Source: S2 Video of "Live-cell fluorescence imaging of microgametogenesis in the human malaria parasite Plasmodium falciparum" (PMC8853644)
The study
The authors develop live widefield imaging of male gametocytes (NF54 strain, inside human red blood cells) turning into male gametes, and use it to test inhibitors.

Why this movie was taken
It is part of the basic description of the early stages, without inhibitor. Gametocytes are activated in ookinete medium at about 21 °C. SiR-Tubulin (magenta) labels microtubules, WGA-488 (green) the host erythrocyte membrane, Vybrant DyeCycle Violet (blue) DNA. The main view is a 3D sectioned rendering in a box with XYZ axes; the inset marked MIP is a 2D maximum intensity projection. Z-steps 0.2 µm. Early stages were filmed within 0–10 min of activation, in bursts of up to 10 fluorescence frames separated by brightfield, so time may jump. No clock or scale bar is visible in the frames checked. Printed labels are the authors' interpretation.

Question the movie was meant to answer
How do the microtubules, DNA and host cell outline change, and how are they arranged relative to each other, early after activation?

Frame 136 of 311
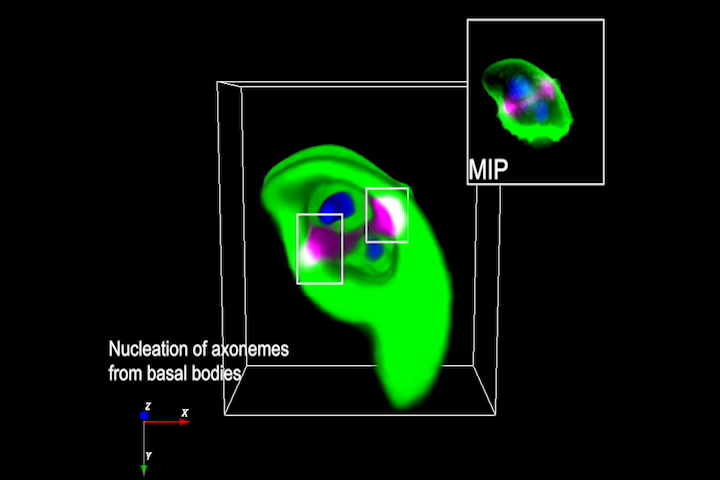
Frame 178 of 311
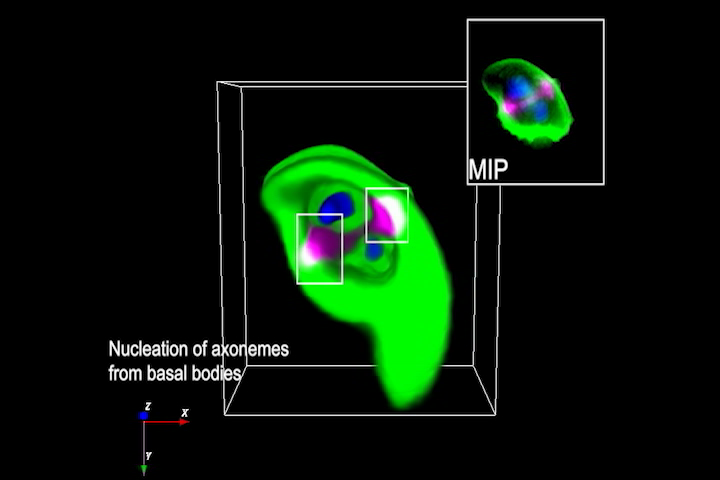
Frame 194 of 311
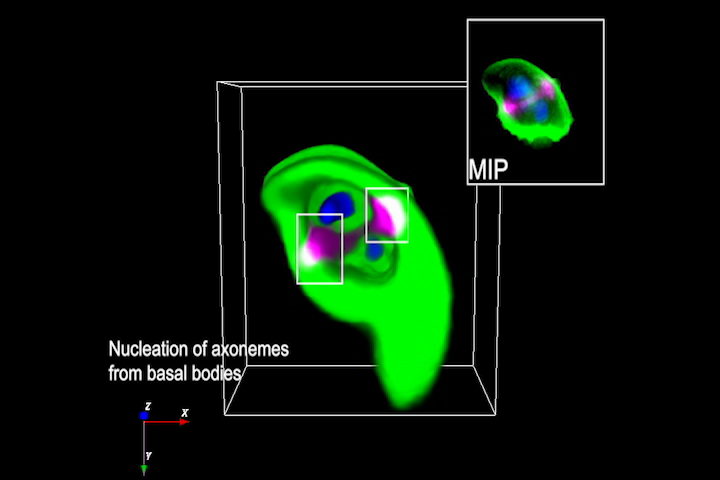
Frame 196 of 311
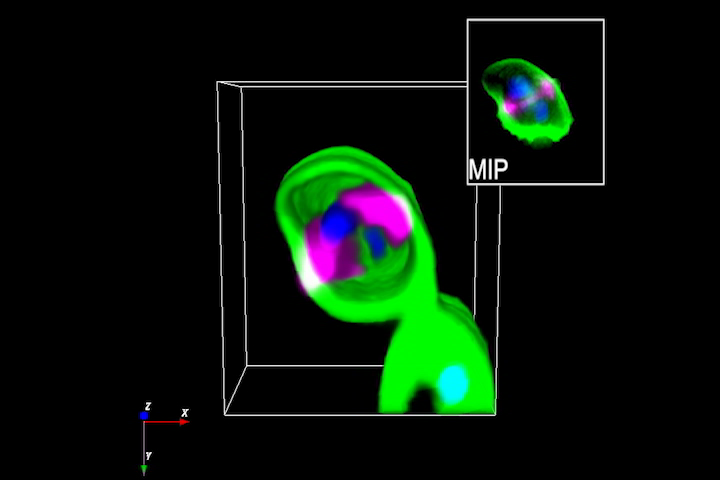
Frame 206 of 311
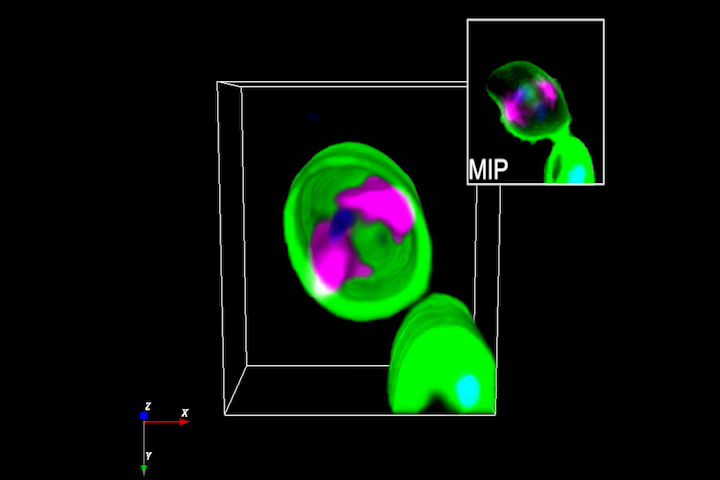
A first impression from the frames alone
Tubulin may leave the spindle's middle before net polymer rises in the peripheral arrays. Seen: the central bar dims while its ends stay bright (136-186), it breaks in section by 196 and is almost gone from the projection by 206, and broad peripheral bands then grow. The earlier notes measured little change in total projected tubulin during the loss and about a doubling afterwards. Known: spindle and axoneme microtubules are organised from linked sites on either side of the nuclear envelope (PMC8789139). Inference: the parasite may first move tubulin from the first spindle to its poles and only then add polymer for axonemes, so the two structures would share a limited tubulin supply. A spindle simply splitting into its poles, or brightness saturation, would look similar.

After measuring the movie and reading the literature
Spindle middle fades as male-gamete tails begin
In one malaria male cell the middle of the first spindle fades within about a minute while total tubulin signal stays nearly level for about 20 seconds and later more than doubles; this looks like a spindle coming apart while tails start to grow, and no transfer of tubulin from one to the other was shown.

No test here can say where the later tubulin came from: that needs raw stacks, separate markers and marked tubulin. What follows is a check of order and amounts in displayed projections.

After activation a male gametocyte builds a first spindle and starts flagellar axonemes from basal bodies at its two ends. The first reader proposed that tubulin first leaves the spindle's middle for the poles, and only then does net polymer rise.

In this one cell the visible event is real. The bar's middle loses three quarters of its signal between frames 100 and 200 (31.8k to 8.1k) while the total falls 4%; the total is +16% at frame 207, +23% at 210, and more than doubles by the end. Pole spacing is steady, capping bright pixels keeps the pattern, and the separate tubulin panels of S1A Fig show the same loss. The 3D view runs ahead of the inset.

The plateau is weak evidence. It spans about two 12-second steps, and totals are also flat within bursts and jump between them in S4 and S6. The largest later jump here coincides with spread of dim signal, and with haze in the figure.

The pole relay is not supported. While the middle loses about 24k, the poles together gain about 5k (all in the lower one) and the rest of the cell about 12k at the same time. Full reuse would cover about 9% of the later gain.

Elsewhere the order repeats only partly, in 1 of 5 movies. In S1 the middle falls 24% with a flat total, which favours the first reader, but tails are already visible and the flanks are rising. Later the bar is lost while the total dips about 23% from its frame-171 peak. In S4 and S6 arrays grow while the middle is bright. S5 keeps its bar, and S3 could not be measured. Outright bar loss is seen in 2 of 5 evaluable cells, so these movies alone do not show it to be general.

The best explanation is first-spindle separation overlapping with axoneme assembly. The paper draws one spindle followed by two, with axonemes, and reports tubulin gathering at poles and rising volume. P. berghei kinetochore bridges split between 2 and 3 minutes, and the first spindle coexists with growing axonemes at 1-2 minutes. What remains new, a brief level total in one cell, is small and open to sampling effects. Minor recycling is not excluded.

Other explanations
1. Relay: spindle tubulin first moves to the poles, then into axonemes (about 7%). The deciding test (photoconversion) cannot be run.
For: total within -6% as the middle empties; the lower pole does gain 5.7k by frame 200 and 8.8k by 203; in S1 the middle falls 172 to 130 with total 858k to 862k.
Against: the middle loses 23.8k by frame 200 while both poles together gain 4.8k and the rest of the cell 11.8k, so there is no pole-first stage. In S1 the ends go 135 to 128 (highest 143) while the flanks rise 67 to 75. In S4 the middle rises 70 to 142 as the total nearly doubles (91k to 164k); S6 adds tails with a bright, clipped bar. Full reuse of the lost middle signal could give at most about 9% of the later gain (24k of about 271k; projection signal is only a proxy). Not excluded: minor recycling through the soluble pool.
2. Sampling, display or projection artefact for the flat-then-rising total (about 18%; not for the bar loss). For: flat within bursts and jumps between them in S4 and S6; one-step 47% jump with haze; clipping, deconvolution. Against: capped totals keep the order; bar loss shows in S1A's separate tubulin panels.
3. Light damage dissolving the spindle (about 5%). For: blue signal falls from before the dimming and is nearly gone by frame 222; authors report phototoxicity. Against: large peripheral arrays still form; dye bleaching would fade blue too.

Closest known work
Nearest: PMC7340582 (opened), live NDC80-GFP in P. berghei; the bridge forms by 2 min, its halves separate and contract to foci by 3 min. Same: timing and shape of the first separation. Differs: kinetochore marker, rodent parasite, no tubulin total. Left as new: only a short level total during bar loss in one P. falciparum cell, which is not distinctive.
PMC8853644 (source, opened): same cell, stages and rising tubulin volume.
PMC8789139 (opened): first spindle, two basal-body tetrads and growing axonemes coexist at 1-2 min, two spindles at 5-6 min. Its moving component is gamma-tubulin, not spindle polymer.
PMC10719364 (opened): mitosis and axoneme nucleation are coordinated together at 1-3 min; no tubulin budget in passages read.
PMC12092005 (opened): EB1 bridge-like spindle between two foci at 2-3 min.
PMC7951857 (opened): passages read gave no test of reuse.
PMC6863624 (not opened; search result): Chlamydomonas flagella and a shared component pool.

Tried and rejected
Using the 3D view for amounts: saturated, cut, and ahead of the inset. A green-area count meant to time that lead was uninformative in the 3D view because of box placement; the lead rests on the visible ghost shape. Tilt or pole shortening: rejected by pole spacing. Saturation as sole cause: rejected by capped totals. Not used: S6 frame 6 and S4 pole positions and off-axis values after frame 20, where tracking failed; S1 middle/end values after frame 171, where the axis no longer follows a bar; whole-frame S1 sums, which include labels. S3 and S5 were judged by eye only. Late totals fall in S4 (195k to 152k) and S1 (1.28M to 1.09M), so bleaching or loss can distort totals.

